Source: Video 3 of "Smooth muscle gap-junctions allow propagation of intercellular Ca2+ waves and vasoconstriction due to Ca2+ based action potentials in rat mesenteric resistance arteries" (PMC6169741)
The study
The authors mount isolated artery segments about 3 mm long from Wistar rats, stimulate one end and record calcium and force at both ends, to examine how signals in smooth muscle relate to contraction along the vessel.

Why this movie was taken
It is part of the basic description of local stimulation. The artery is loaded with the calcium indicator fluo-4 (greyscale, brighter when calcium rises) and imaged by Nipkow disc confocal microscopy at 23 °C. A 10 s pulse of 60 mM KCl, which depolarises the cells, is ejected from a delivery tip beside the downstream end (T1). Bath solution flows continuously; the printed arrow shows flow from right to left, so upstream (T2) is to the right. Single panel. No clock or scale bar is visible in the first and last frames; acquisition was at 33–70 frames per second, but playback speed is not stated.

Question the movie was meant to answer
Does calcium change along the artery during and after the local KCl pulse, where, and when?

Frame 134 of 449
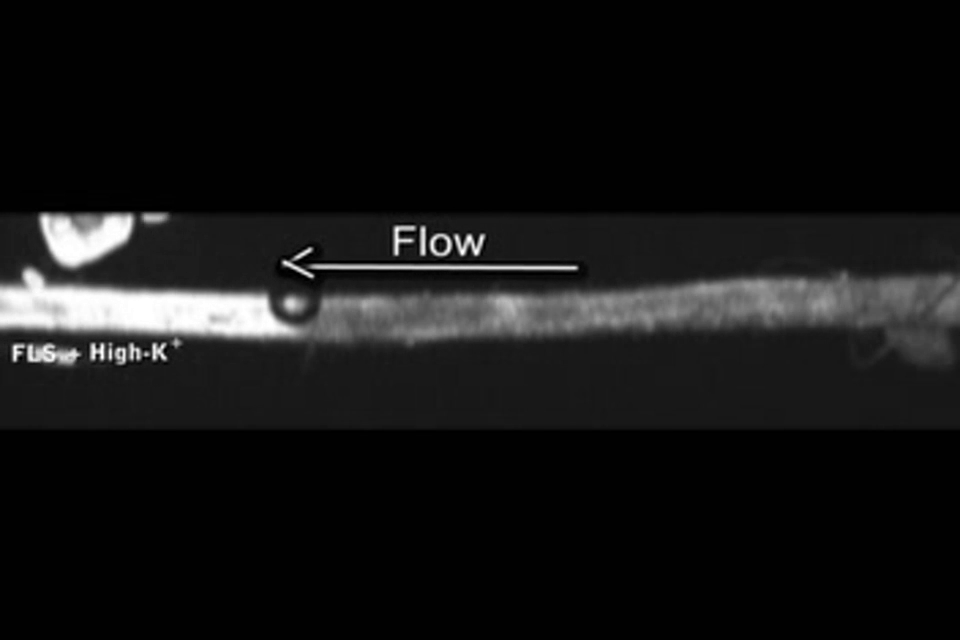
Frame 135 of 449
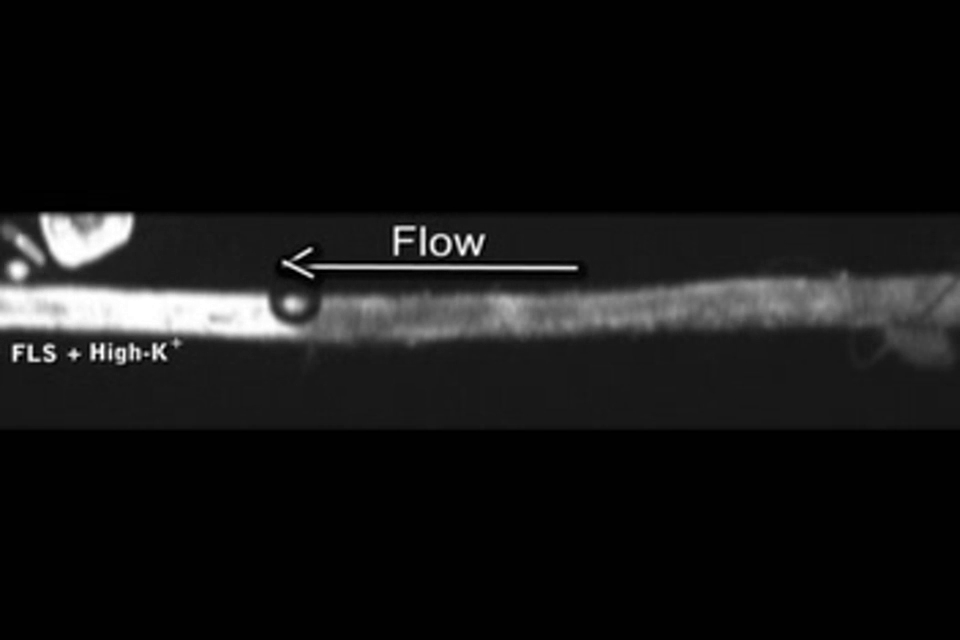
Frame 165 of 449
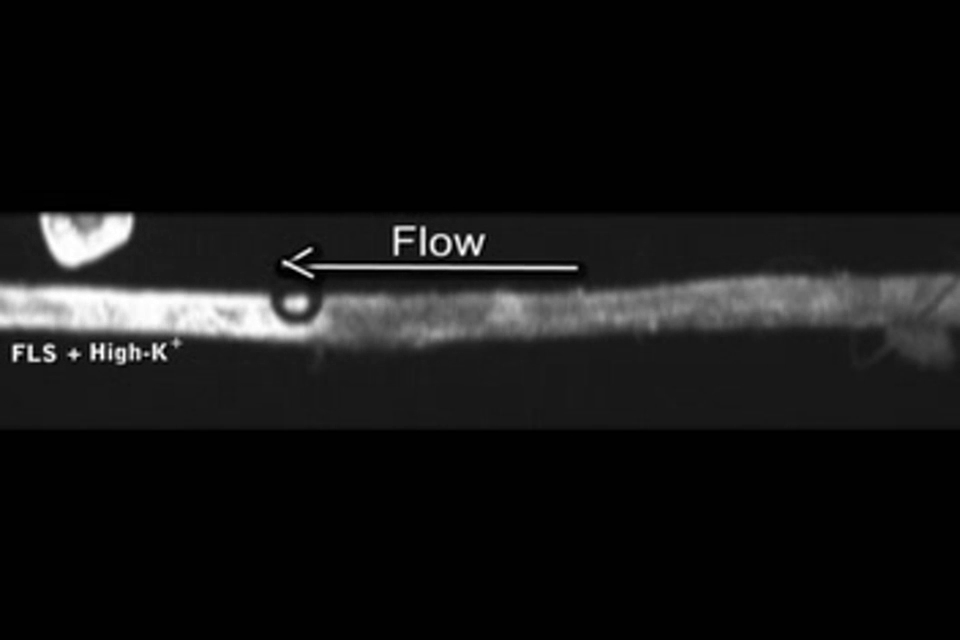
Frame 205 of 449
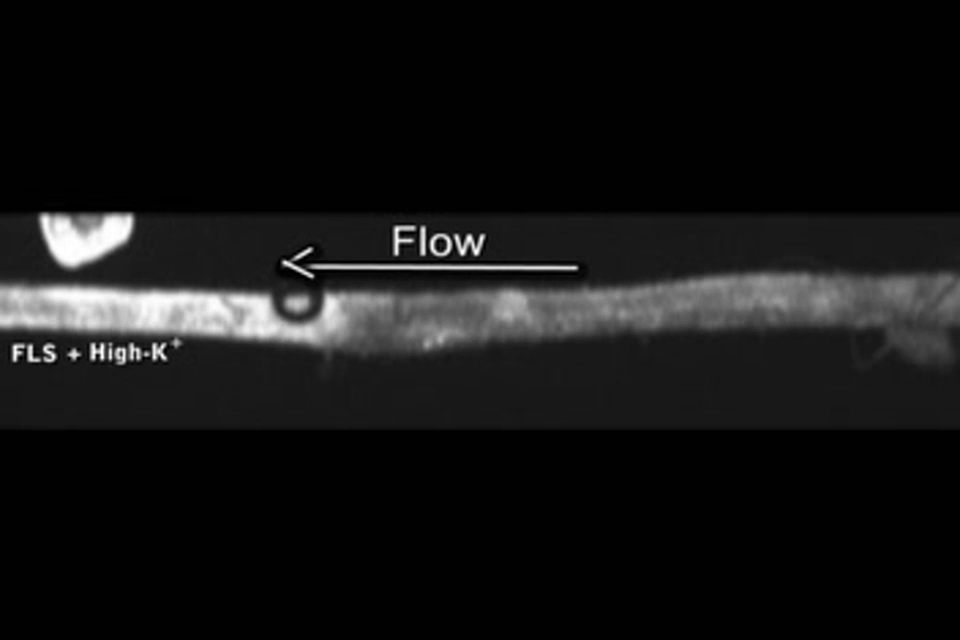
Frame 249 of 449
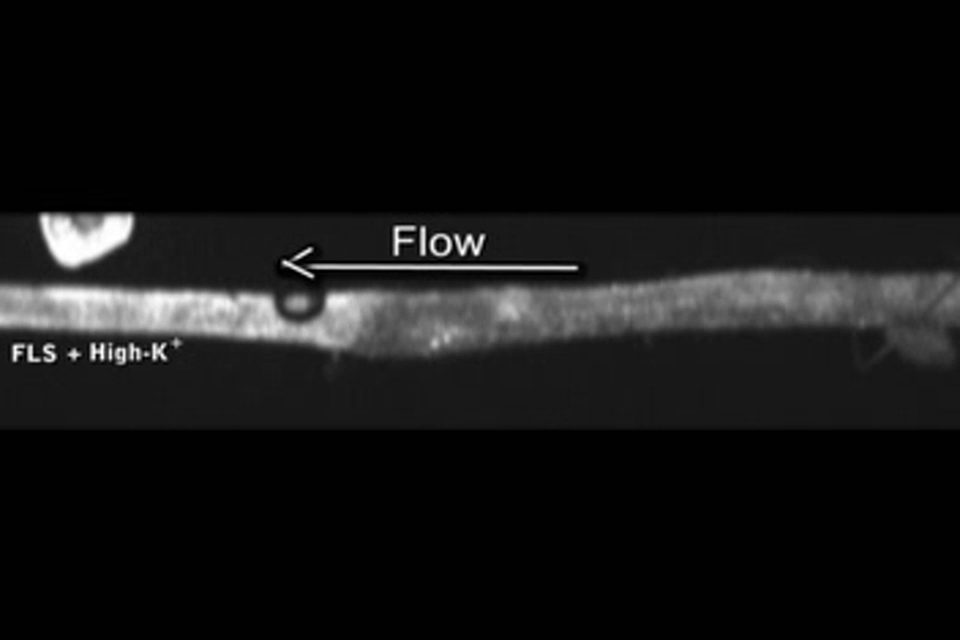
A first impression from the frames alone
Passive wall widens on opposite sides along its length, giving the artery a slight S-shape. Seen: the widening is not a symmetric balloon. Just beyond the front, the far-side edge bows outward much more than the tip-facing edge. Many vessel widths further toward T2, the tip-facing edge bows outward while the far edge stays nearly still. Neither stretch brightens strongly with fluo-4. Inference: uniform luminal distension should push both edges out, so alternate-sided bowing suggests axial buckling, roll, or movement on hidden supports driven by the lengthening active segment. Fluid displacement may add to it. A mechanical disturbance reaching so far could reach a remote force sensor without any calcium wave, which bears on how T2 force is read.

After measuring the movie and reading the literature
Contracting artery end shoves the wall beside it
In both arteries examined that had one end locally stimulated, the unstimulated wall next to the contracting end was pushed along the vessel; in one of the two it also widened on alternate sides, giving a slight S, and why it does so is not tested.

What is untested comes first. This movie has no depth view, pressure record, force record or contraction block, so the cause is inferred. My one extra test, whether the contracting segment lengthens here, failed its control and is inconclusive.

The first reader was right about the pixels. After the pulse at T1, the quiescent wall widens on opposite sides along its length. Just beyond the calcium front the far edge moves out 16 px against 7 px for the tip-facing edge. Farther toward T2 the tip-facing edge moves out 12 px while the far edge stays within 0.3 px. The centreline shifts about 5 px one way and 6 px the other, at five of five thresholds. It is a slight S on real widening. T1 calcium rises at frame 84 and both bows begin at frames 118-120, so neither precedes the T1 response.

The more telling motion lies along the vessel. A spur at the front is carried 42 px toward T2, and wall farther on moves progressively less, to about zero near the right end. Bath flow runs the other way. Texture also slides sideways, as in a roll, though that rests on less certain tracking.

Two arteries had a local pulse with quiescent wall beyond it. Both show the shove. In mmc4 it ends in a kink whose two edges move 18-20 px the same way and largely recover, and there the stimulated end does lengthen: the shift grows from about 22 px at x 60 to 42 px at x 150. The double bow and far widening appear in one of the two. A third artery, mmc6, bends into an S, but while all its wall contracts.

The Methods thread each artery on a 50 um rod clipped to the chamber, visible in mmc2. A tube pushed lengthwise around a rod should bow and roll. I put this at 0.6 as main driver. Against it, a 7% squeeze cannot produce 27-53% widening, mmc4 has the shove without far widening, the bows outlast calcium, and shifts within this movie's T1 segment do not show simple lengthening. Displaced fluid or flattening probably contributes.

The suggested effect on T2 force is not supported: T2 force is plotted flat. A milder caution survives: regions fixed near the front sample moving wall.

I found no mention in the text I read, though Fig. 2A,B show the kink and Fig. 1Bc a one-sided step. Artery buckling is known. This is a new, probably rig-dependent case of a known kind.

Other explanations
1. Luminal fluid displaced from T1 distends the passive wall, with a rod blocking one side. For: width rises over the whole wall beyond the front, far more than a 7% squeeze explains. Against: it does not give the graded axial shove or the pure-bend kink of mmc4; T1 narrows only about 3-5 px in projection here, though that trace is disturbed by saturation and depth is unseen. As a contributor 0.45; as main driver 0.2. Not separable without depth or pressure.
2. Flattening or rolling changes the projected width without real distension. For: a dim strip appears along the far edge late on, and texture slides. As a contributor to width 0.5; it still needs a driver.
3. Delivery jet or bath flow. The jet starts near frames 66-70, bows near 118-120, and they outlast it; bath flow opposes the shove. 0.05.
4. Stage or focus drift. The tip creeps about 1.5 px and x 880-910 is nearly still axially. 0.03. Slow out-of-plane motion of the vessel is not excluded.
5. Active upstream relaxation. No calcium fall beyond bleaching, but intensity alone cannot exclude it. 0.05.
6. Threshold or bleaching artefact. Unlikely: 5 of 5 thresholds agree. 0.02.

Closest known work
Nearest opened: PMC8414815, theory of artery buckling; cites reduced axial tension as a cause and lists twist, helical, bulging and collapse modes. Same: an axially restrained artery loses straightness. Differs: pressure-driven and passive. Left as new: a local contraction as the trigger, with a measured axial shove of quiescent wall, in 2 arteries of one rig.
PMC6221078 (opened in passages): half-stimulated pressurised rat mesenteric arteries; high K+ constriction not conducted. Differs: cannulated, diameter only; no shove or bowing in the passages read.
PMC8664829 (opened in passages): circumferential smooth muscle and gut lengthening, growth over days. Shares only the idea that squeezing may lengthen a tube.
PMC3369246 and PMC3630280: tried, not available. PMC4989902: seen in a check, not opened.

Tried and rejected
Lengthening of the T1 segment in this movie: one-step rest-to-end matching failed its control on passive wall and gave non-monotonic shifts; incremental tracks from frame 200 point the other way. Not claimed here; supported only in mmc4.
Finding the hidden rod: the late dim strip would leave the vessel on the left if extended by eye, and far-edge line fits leave 1.5-2.9 px residuals and are not collinear. Not claimed.
Recovery with calcium: expected if purely driven by ongoing contraction, but the bows persist to the end.
T1 narrowing as a fluid-volume estimate: trace disturbed by saturation and beads.
mmc6 as a repeat: edges move unequally (tip-facing +28 against far -1 px at x 500-560; +10 against -16 px at x 600-660, frame 150), but the whole wall is contracting.
Effect on the T2 force sensor: flat T2 force in Figs 2 and 5; no force record for this movie.

